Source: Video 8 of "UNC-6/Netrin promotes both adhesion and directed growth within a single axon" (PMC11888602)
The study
The authors film axons growing out in living, levamisole-anaesthetised C. elegans larvae and compare wild type with mutants of the guidance cue UNC-6/Netrin, its receptor UNC-40/DCC and related genes.

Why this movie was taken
It shows the PDE neuron in an L2 larva that lacks its own UNC-6 (null allele unc-6(ev400)) but carries two transgenes making a non-diffusible UNC-6 fused to a transmembrane domain. Pmec-7 drives it along the ventral sublateral nerve cord, Punc-4 at the ventral nerve cord. The single greyscale channel should be the membrane marker Plin-32::mCherry-PH described for these PDE movies; it labels PDE and also the neighbouring PVD neuron and the PDE sheath and socket glia. UNC-6 itself is not visible. Spinning-disk confocal, one image every 3 min; the printed clock runs from 0 to 234 min. Scale bar 5 µm. No cells or nerve cords are labelled in the frames. A red circle is drawn on the frames; the paper does not explain it, and it may mark a tracked point on the axon.

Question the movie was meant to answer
How does the PDE axon behave over time when the only UNC-6 present is tethered to membranes at these two locations?

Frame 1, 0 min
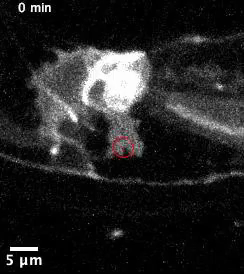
PDE, a dopaminergic mechanosensory neuron born after hatching in the V5 lineage, is at an early stage of axon outgrowth here. The saturated cell body gives off a broad, faint process about 8 µm long with a blunt, slightly splayed end. This is probably the young axon with its growth cone, and the circle sits on its leading part. The weaker membranes around the soma probably belong to PVD and the sheath and socket glia, though one label cannot separate them.

In wild type, the PDE axon grows ventrally to the ventral nerve cord and then branches along it. UNC-6 acts through UNC-40/DCC, which polarizes the axon's actin-driven protrusion ventrally. UNC-6 can be secreted, so it could act at a distance or as an adhesive, contact-dependent cue. Here the only UNC-6 is membrane-tethered, so it should act only where PDE membrane touches a presenting cell: first the ventral sublateral cord, then the ventral cord.

If the process points ventrally, as I infer, it is already oriented that way. Its visible tip lies about 4 µm short of a thin, continuous longitudinal process, whose identity (possibly the sublateral tract) is unconfirmed. Contact is not visible, but fine filopodia could be too dim to see.

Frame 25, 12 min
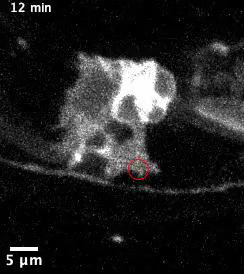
The PDE axon extends in the presumed ventral direction while its growth cone keeps remodelling its flanks. Measured against the soma or the longitudinal process, the leading part advances about 3 µm by 9 min, then stalls or slips back slightly by 12 min. Meanwhile, a lobe on one flank at 3 to 6 min is largely gone by 12 min. The opposite flank broadens after 9 min toward the weakly labelled neighbouring membranes, where overlap in a single label hides the boundary. This pattern fits actin protrusion being tried on several sides, with one direction persisting longer.

The gap to the longitudinal process narrows from about 4 µm to roughly 2 µm, and contact is still unproven. So this advance need not depend on touching that process: unseen filopodia might already touch tethered UNC-6, or UNC-6-independent outgrowth might be driving it. In the HSN neuron, UNC-40 still polarizes without UNC-6 when unc-53 is also lost, but in fluctuating directions (PMC3863414), so a short ventral run alone cannot show guidance.

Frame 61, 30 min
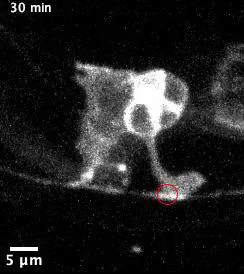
The PDE axon reaches the longitudinal process and changes from a broad, exploring form to a narrow shaft with a compact growth cone. The leading edge hovers just short of it through about 21 min, appears to meet it by 24 min, and then flattens into a bright strip about 4-5 µm long by 30 min. Meanwhile the sheet bridging to the neighbouring membranes thins from about 18 min and clears, leaving a stalk about 2 µm wide; the flank broadening I noted earlier was therefore transient.

If this process is the sublateral tract carrying tethered UNC-6, contact could hold UNC-40 and actin protrusion at that face, while unsupported membrane retracts. That remains a guess: much of the narrowing precedes clear contact, and overlapping labelled membranes could brighten the strip. A lobe about 5 µm long also extends to one side, partly off the process, so protrusion is not confined to the contact. The growth cone has not yet visibly crossed.

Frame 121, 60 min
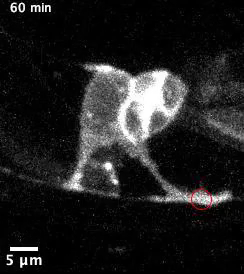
The PDE growth cone spreads along the longitudinal process instead of crossing it, and reverses its direction along that process as it does so. From 33 to 39 min it first lays an arm about 6 µm long toward the neighbouring labelled cells, while still ruffling and sending a finger off the process on the other side. By 45 min that arm has withdrawn from the process, the free membrane has collapsed onto it, and the growth cone lengthens the opposite way until about 57 min. A small protrusion at 48 to 51 min and a short foot on the opposite side of the shaft are both transient. By 60 min the strip spans about 15 µm, roughly two-thirds of it facing away from the neighbouring cells, and the straight shaft leans that way, perhaps under tension.

If this is the sublateral tract, the behaviour fits tethered UNC-6 acting by contact: UNC-40 engaged along the presenting membrane would favour adhesion and actin protrusion there, without setting which way to grow along it. UNC-6-independent fasciculation could look the same, and overlapping membranes make the strip's exact ends uncertain. No protrusion is visible beyond the process toward the presumed ventral cord.

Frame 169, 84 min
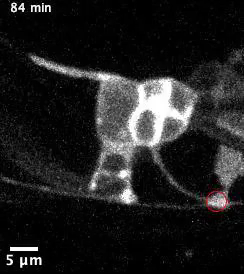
The PDE growth cone gives up most of its spread along the longitudinal process and redirects protrusion back to the soma side, away from the presumed ventral cord. The 15 µm strip first loses its short arm facing the large neighbouring cell, by 63 min, then shortens at the leading end to a knot about 4 µm across. A small spike at 66 min branches by 72 min, is a finger about 7 µm long by 78 min, and by 84 min is a broad fan on a narrow neck. The shaft thins and now curves.

Actin protrusion has therefore probably repolarized while adhesion persists at the knot. If this is the sublateral tract, contact with tethered UNC-6 can retain the axon without fixing its direction. Another cue, or fluctuating UNC-40 polarity, could drive the turn.

The large neighbour, possibly PVD, extends a slender process about 11 µm over the same period, so outgrowth elsewhere continues.

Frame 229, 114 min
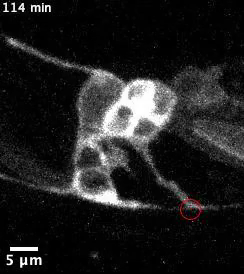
The PDE growth cone swings back toward its own cell body, reversing its earlier outgrowth while the axon stays anchored to the longitudinal process. The fan beyond the knot sharpens into irregular lobes and crosses to the soma side by 93 min. By 99 to 102 min it is a sheet over the shaft that merges with the soma base, its centre having moved about 9 µm in 18 min, roughly 0.5 µm/min. The sheet then shrinks, and by 114 min a ragged lobe about 5 µm across lies against the adjacent cells, linked to the soma base by a thin arch. This is probably the same growth cone, though a new PDE or glial protrusion is possible. The knot shrinks to a small contact but holds. If the process carries tethered UNC-6, adhesion there keeps the axon attached without confining actin protrusion ventrally.

Over the same period, the pair of adjacent cells begins its own outgrowth. Their membrane next to the process brightens, and they throw out a lobe on the side away from PDE at 96 to 102 min, which is gone by 105 min. They then send a bright process along the longitudinal process toward PDE, its front about 12 µm from the PDE contact at 111 min and 7 µm at 114 min.

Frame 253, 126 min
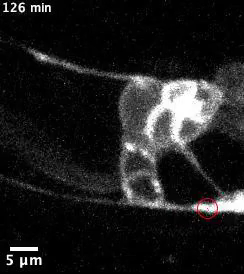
A growth cone from the adjacent cells grows along the longitudinal process and passes over the PDE contact. Its bright front, still continuous with the base of those cells, reaches the PDE knot by 117 min and lies about 6 µm beyond it at 120 min and 11 µm beyond it at 123 min. That is about 2 µm/min since 111 min. By 126 min the stretch behind it has dimmed to a thinner strand, leaving a swollen, bright growth cone about 3.5 µm thick whose tip is out of the field. The front travels from those cells toward PDE and not the reverse, so one of them most likely owns this membrane, although PDE membrane at the contact may add to it.

PDE itself does much less. Its soma-side lobe collapses onto the adjacent cells by 117 min and is gone by 120 min. The lower part of its shaft thickens, and a dim pad sits on its foot at 120 min, probably a small growth cone rebuilding at the retained contact. By 126 min the shaft is thin and straight again.

If the process carries tethered UNC-6, it may be a shared track that several axons adhere to. PDE remains attached, and nothing visibly crosses toward the presumed ventral cord.

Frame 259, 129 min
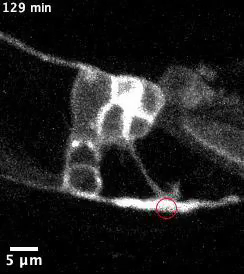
The neighbour's growth cone straddles the PDE contact, while PDE makes only a small protrusion of its own. Measured from the shaft's foot, the bright body reaches about 9 µm back toward the cells it came from and about 6 to 8 µm beyond the foot. There it tapers into a thin extension ending about 14 µm out. A strand still connects it to the adjacent cells. The body covers more of the process on that side than at 126 min, so membrane has probably slipped or spread back as well as forward; a focus change may exaggerate this. PDE membrane lying under it cannot be separated, and some of the strip could be a PDE growth cone spreading along the process.

A spiky tuft about 3 µm tall points back to the soma side beside the foot. It is dimmer than the body on the process and closer to PDE's own shaft in brightness, so it is probably PDE's. If the process carries tethered UNC-6, adhesion there still does not confine PDE protrusion to it. No membrane visibly crosses toward the presumed ventral cord.

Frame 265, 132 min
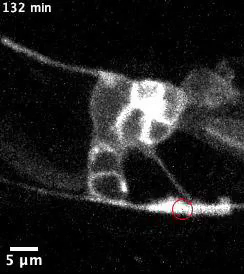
The neighbour's growth cone pauses on the longitudinal process across the PDE contact, and the PDE axon stays anchored beneath it. After allowing for the worm's shift, its body shortens by about 1.5 µm on the side facing the adjacent cells, and a thin strand links it back to them. On the other side it ends bluntly about 7-8 µm from the shaft's foot with a small soma-side bump, short of the 11 µm its front reached at 123 min, so it has stalled or slipped back. Whether its thin extension grew is unknown, because it runs out of the field.

The spiky tuft beside the PDE foot is gone; it probably collapsed onto the process, though the distal bump could be the same protrusion displaced. The PDE shaft is thin and looks straighter, perhaps under tension.

If tethered UNC-6 lies here, UNC-40 adhesion could hold the PDE foot in place, but nothing here reports it. One 3 min step is too short to show a chosen direction. No membrane visibly crosses toward the presumed ventral cord.

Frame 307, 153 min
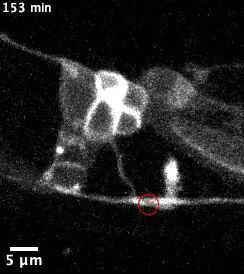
The neighbour's growth cone clears the PDE contact and turns its protrusion off the longitudinal process toward the soma side. Its rear leaves the stretch facing its own cells by 135 min, and a strand remains there that is two- to three-fold brighter than the process was before it came, as expected of a trailing axon. From about 138 min membrane rises off the process, ruffles into a spiky tuft by 144 min, and by 153 min is a club about 7 µm tall with a bright tip, standing about 6 µm beyond the PDE foot. Its brighter label and its history tie it to the neighbour, though a PDE contribution is not excluded.

The PDE axon ends in a thin shaft at the process. Its clearest protrusion is a small fork halfway down the shaft at 135 min, gone by 138 min, so PDE still tries side branches but does not keep them.

The neighbour's turn resembles PDE's own at 66 to 84 min. Leaving the process is therefore probably not peculiar to PDE, and a shared cue or obstacle could cause it. The shaft bends from 147 min as tension falls, or through tilt. Nothing visibly crosses toward the presumed ventral cord.

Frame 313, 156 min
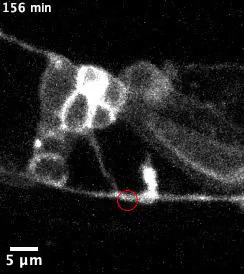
The growth cone that probably belongs to the neighbouring cell keeps its protrusion on the soma side of the longitudinal process and becomes compact without extending further. The club's bright head and dimmer neck become a stout, evenly bright column about 6 µm tall, ending in a faint, narrow spike, so total reach stays near 8 µm. The spike is probably a filopodium or the remnant of a retracting tip; one interval cannot separate these.

Membrane between the PDE foot and the column dims, as if the growth cone is drawing it into the protrusion, although focus may contribute. The column stands about 5 µm from the foot and leans slightly toward the PDE shaft without visibly touching it.

The PDE axon does not visibly change: a thin shaft still ends at the process, with no protrusion of its own. The shaft is straighter as the soma and process move about 1 µm apart, so body movement or tilt probably explains part of its earlier bend. Nothing visibly crosses the process.

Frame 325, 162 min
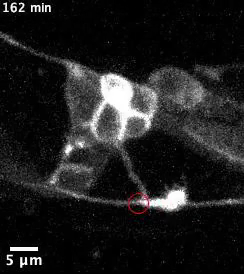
The neighbour's probable growth cone abandons its soma-side protrusion and pulls that membrane back onto the longitudinal process. The 6 µm column has already slumped into a low, curved club by 159 min. By 162 min it is a compact knob about 2.5 µm tall, with only faint spikes, probably filopodia or retraction remnants, above it. The fall happens mostly within one interval, so the column was not stable.

The strip linking the PDE foot to the knob brightens over the same minutes, as if membrane returns to the process. The outer edge stays about 7 µm from the foot, so the growth cone gains no ground along it. The soma and process come about 2 µm closer, so tilt or focus may add to the shortening, but not explain it all.

PDE's shaft stays thin and attached, and its foot is the only part of PDE that can be identified at the process. If tethered UNC-6 lies here, adhesion could retain both axons, but the movie does not show which molecule does so. Nothing visibly crosses toward the presumed ventral cord.

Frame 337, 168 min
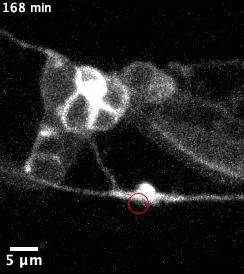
The neighbour's probable growth cone finishes collapsing its soma-side protrusion and resumes extending along the longitudinal process, away from its own cells. By 165 min the knob settles into a low, ragged mound that tapers onto the process. By 168 min the mound has rounded into a smooth, spike-free bead about 3 µm across, while bright membrane continues past it. That membrane reaches about 12 µm from the PDE foot, up from about 7 µm at 162 min. Some of the gain could be focus, because the process brightens further along too.

The smooth bead suggests that actin protrusion off the process has stopped there, and membrane is probably moving from the bead into the new extension. If tethered UNC-6 lies here, adhesion to the presenting membrane could favour this growth, though fasciculation without UNC-6 would look similar. PDE membrane may lie in the same strip, but nothing links the extension to PDE's shaft more closely than to the strand from the neighbouring cells.

The PDE shaft is thin and faint but still attached, and nothing visibly crosses toward the presumed ventral cord.

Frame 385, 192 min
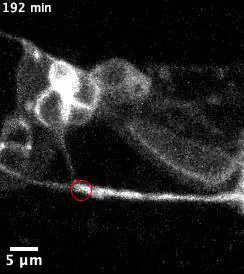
Bright membrane fills the longitudinal process beyond the PDE contact, most likely because the neighbour's growth cone moves on along it. By 171 min the bead is a low, ragged mass with a short spike; by 174 min it is nearly flat, and bright membrane runs to the field edge, at least 24 µm from the PDE foot. Between 165 and 174 min the process 12 to 18 µm beyond the foot roughly doubles in brightness, and it stays bright through 192 min, which makes focus alone an unlikely cause.

The change is fast, so membrane may also be filling an extension that was already there. At 192 min the field edge, about 30 µm out, also catches strongly labelled tissue that is broader than an axon, so some of the far signal may come from another source. The advancing tip is not identifiable.

PDE may have an arm inside this strip, because its foot lies at the strip's bright inner end, but one label cannot separate it. If tethered UNC-6 lies here, UNC-40 adhesion could keep the PDE foot attached. The shaft stays thin, its changing angle probably reflecting body movement. Nothing visibly crosses toward the presumed ventral cord.

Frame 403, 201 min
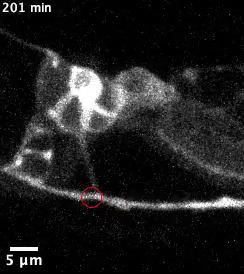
The swelling beside the PDE contact thins out, as the growth cone that occupied it becomes or leaves behind a plain axon. It persists at 195 min, is much reduced by 198 min, and leaves only a slight thickening about 5 µm beyond the foot at 201 min. The long strip beyond it stays bright. A small soma-side swelling appears about 23 µm from the foot at 201 min. It could be a protrusion or a varicosity; one frame cannot tell.

Toward the adjacent labelled cells, the dim stretch brightens into a continuous strip. This now joins those cells to the long strip, as expected if their axon runs the whole way under the PDE foot; a PDE arm is possible too. Those cells also look sharper as the worm shifts, so focus may explain part of the gain.

PDE itself shows only its thin shaft and its held contact. If tethered UNC-6 lies here, UNC-40 adhesion could maintain that contact, although other adhesion would do so equally well. Nothing visibly crosses toward the presumed ventral cord.

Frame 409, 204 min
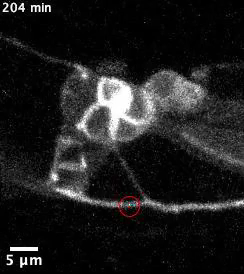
The PDE axon stays firmly joined to the longitudinal process while the tissue carrying that process slides about 4 µm relative to the soma. The shaft swings to a steep slant and lengthens only slightly, to about 12 µm. The thickening beyond its foot moves with it, still about 5 µm away, so the foot has probably not crept or zippered along the process. Body movement explains the new angle better than growth-cone traction.

The swelling seen 23 µm out would now lie outside the field, so whether it was a protrusion or a varicosity stays open. The visible strip along the process is slender and smooth, more like settled axon than growth cone. It runs without a break from the adjacent labelled cells, past the PDE foot and onward, which fits one axon from those cells with PDE attached to it.

If tethered UNC-6 lies here, UNC-40 adhesion could help the PDE junction withstand this strain, though other adhesion molecules would serve equally. Nothing visibly crosses toward the presumed ventral cord.

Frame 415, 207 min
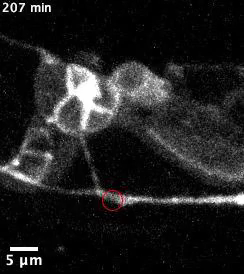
The PDE axon keeps its contact with the longitudinal process, while the strand on the side facing the adjacent labelled cells fades. The strip that was continuous at 204 min is now a faint, narrow strand for about 10 µm between those cells and the PDE foot. An axon running there from the cells has probably tilted partly out of focus, since a settled process is unlikely to vanish within 3 min; thinning is also possible. The cells' own stretch stays bright, so whole-field dimming is unlikely.

The strip beyond the foot brightens from about 5 µm out, with a thick, bright portion about 25 µm out at the field edge. This is probably the swelling seen at 201 min, so a brief protrusion looks less likely than a varicosity or growth cone; its owner is not known.

The process slides back about 2 µm relative to the soma and the shaft becomes steeper, supporting body movement as the cause of its changing angle. The junction holds, consistent with UNC-40 adhesion if tethered UNC-6 lies here. Nothing visibly crosses toward the presumed ventral cord.

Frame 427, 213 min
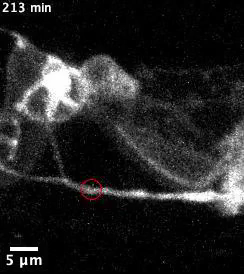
The PDE axon keeps its junction on the longitudinal process, and the shifting worm shows again the strongly labelled membrane about 30 µm from the shaft's foot. It is broad, spreads to both sides of the process, and continues into a dim band rising on the soma side. Its size suggests another labelled cell or tissue more than a growth cone, although an axon tip could lie within or against it. A process from that source could account for some of the far end of the bright strip.

The swelling about 25 µm out persists as an elongated thickening, more like a varicosity or overlapping membranes than a brief protrusion. The strand toward the adjacent labelled cells looks continuous again by 213 min, so focus explains its fading at 207 min better than withdrawal. This supports an axon from those cells that runs past the PDE foot.

The shaft is fainter, partly through focus, but attached. If tethered UNC-6 lies here, UNC-40 adhesion could maintain that contact; nothing clearly attributable to PDE crosses ventrally.

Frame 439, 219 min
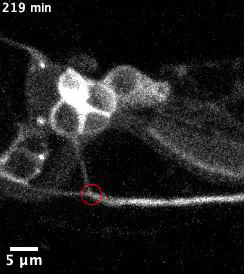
The PDE axon holds its contact with the longitudinal process, with no new growth cone visible. The foot of the shaft shifts with the soma and the shaft stays about 10-11 µm long, so the junction probably does not creep. The circle was about 5 µm beyond the foot at 213 min and sits on it by 219 min, so in these frames it is not marking a fixed point on the axon.

The thickenings about 13 and 25 µm out along the strip are still there at 216 min, but by 219 min the strip is evenly bright. This weakens the varicosity reading: membrane may have redistributed, or overlap and focus changed. The strand toward the adjacent labelled cells fades again while their outlines sharpen, so focus remains a better explanation than withdrawal.

If tethered UNC-6 lies here, UNC-40 adhesion could maintain this held contact, although other adhesion would do so too. No branch toward the presumed ventral cord is visible, and how far any PDE membrane runs along the strip cannot be told.

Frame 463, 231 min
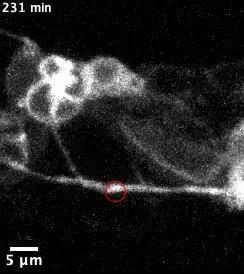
The PDE axon remains anchored to the longitudinal process, with a faint spike on the strip beyond it the only hint of fresh protrusion. By 231 min a thread about 3 µm long rises on the soma side, roughly 11 µm beyond the shaft's foot. A weaker stub at 228 min lies about 13 to 14 µm out, so the two may be separate, short-lived filopodia, or another labelled process coming into focus. They could belong to PDE or to the neighbour's axon sharing the strip.

A compact bright spot appears about 7 µm from the foot by 231 min, perhaps gathering membrane. The strand toward the adjacent labelled cells brightens again, most clearly by 231 min. Its repeated fading and return favours a persistent axon moving in and out of focus over growth.

The shaft slants more but keeps its length, so body movement, not traction, probably tilts it. The large bright membrane returns to view about 30 µm out.

If tethered UNC-6 lies here, UNC-40 adhesion could retain the PDE foot. No convincing ventral branch is visible.

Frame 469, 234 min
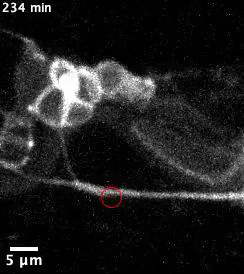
The PDE axon ends the movie still anchored to the longitudinal process, with no visible growth cone or ventral branch. The faint soma-side spike and the bright spot 7 µm beyond the foot are both gone, leaving the strip smooth. The spike may have been a short-lived filopodium and the spot a brief gathering of membrane, but focus also changed: the soma cluster and adjacent cells look sharper, and the strand toward those cells fades near them again.

The soma shifts about 2 µm relative to the foot and the shaft becomes steeper while staying about 10 µm long, so body movement again explains its angle.

Across the movie, PDE reaches this process by about 30 min, spreads along it, swings its growth cone back toward the soma and then persists as a thin attached shaft. The bright growth cone that later used the process most likely came from the adjacent cells. If this is the sublateral tract, tethered UNC-6 may support UNC-40-dependent contact without sustaining ventral growth to the next source. UNC-6-independent adhesion remains possible, and the shared strip leaves PDE's final reach unresolved.

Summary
PDE sends out an axon by actin-driven protrusion, normally oriented ventrally by UNC-6 acting through UNC-40/DCC. Here UNC-6 is tethered, so it should act only where PDE touches a presenting cell. At 0 min the young axon is broad and short of a longitudinal process. It reaches that process by 24 min, narrows, spreads first toward neighbouring labelled cells (33-39 min), then the other way, to about 15 µm by 60 min. Its growth cone next swings back toward the soma as a fan (66-84 min) and sheet (99-102 min), leaving a lobe that is gone by 120 min. Meanwhile a pair of adjacent cells sends its own bright growth cone along the process. Its front moves at about 2 µm/min, crosses the PDE contact at 117-120 min and leaves a strand behind. This growth cone most likely makes the club that rises at 138-153 min and collapses by 162-165 min, and the long bright strip from 168 min. PDE meanwhile is a thin shaft whose contact holds to 234 min, with only small side protrusions (129, 135 min).

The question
Partly answered. PDE extends to the longitudinal process, stays attached and spreads along it (24-63 min), but then protrudes back toward the soma (66-114 min). No PDE branch visibly crosses beyond the process in about 200 min of contact. In the wild-type larva of Video 1 the axon also spreads along a level about 11 µm below the soma, but by about 57 min it sends a protrusion ventrally from there, and it nears a labelled line about 20 µm below the soma by 96-114 min. The process here lies about 12 µm below the soma, closer to the first level, which fits a sublateral tract. Identity and rotation of the worm are not labelled, however, so the ventral cord is not excluded. The unc-6 null larva of Video 1 also reaches a similar level, spreads along it, and lifts off and returns. Arrival and spreading therefore need not depend on tethered UNC-6. The long-held contact might, but one larva of each kind cannot show that. UNC-6 is invisible, and PDE membrane in the shared strip cannot be separated.

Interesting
1. PDE's contact with the process holds while its growth cone moves about 9 µm back toward the soma in 18 min (84-102 min). Adhesion and protrusion polarity may be controlled separately. I am confident of the event, but it is seen clearly once in PDE. Imaging UNC-40::GFP and F-actin in PDE, with and without tethered UNC-6, would test this.

2. A growth cone from the adjacent cells travels the same process, passes under the PDE foot, then also turns toward the soma side before moving on. Both may respond to a shared cue or obstacle on this tract. Confidence is high that the front starts at those cells and moderate that all later bright membrane is theirs. Separate labels for PDE and the neighbours, or laser removal of the pair, would test it.

3. PDE withdraws its arm facing the neighbouring cells twice, by 45 and by 63 min, while the opposite arm lasts longer. Arms may compete for membrane or actin, or those cells may repel PDE. Confidence is moderate to low, because labels overlap. PDE-only labelling and laser removal of one arm would help.

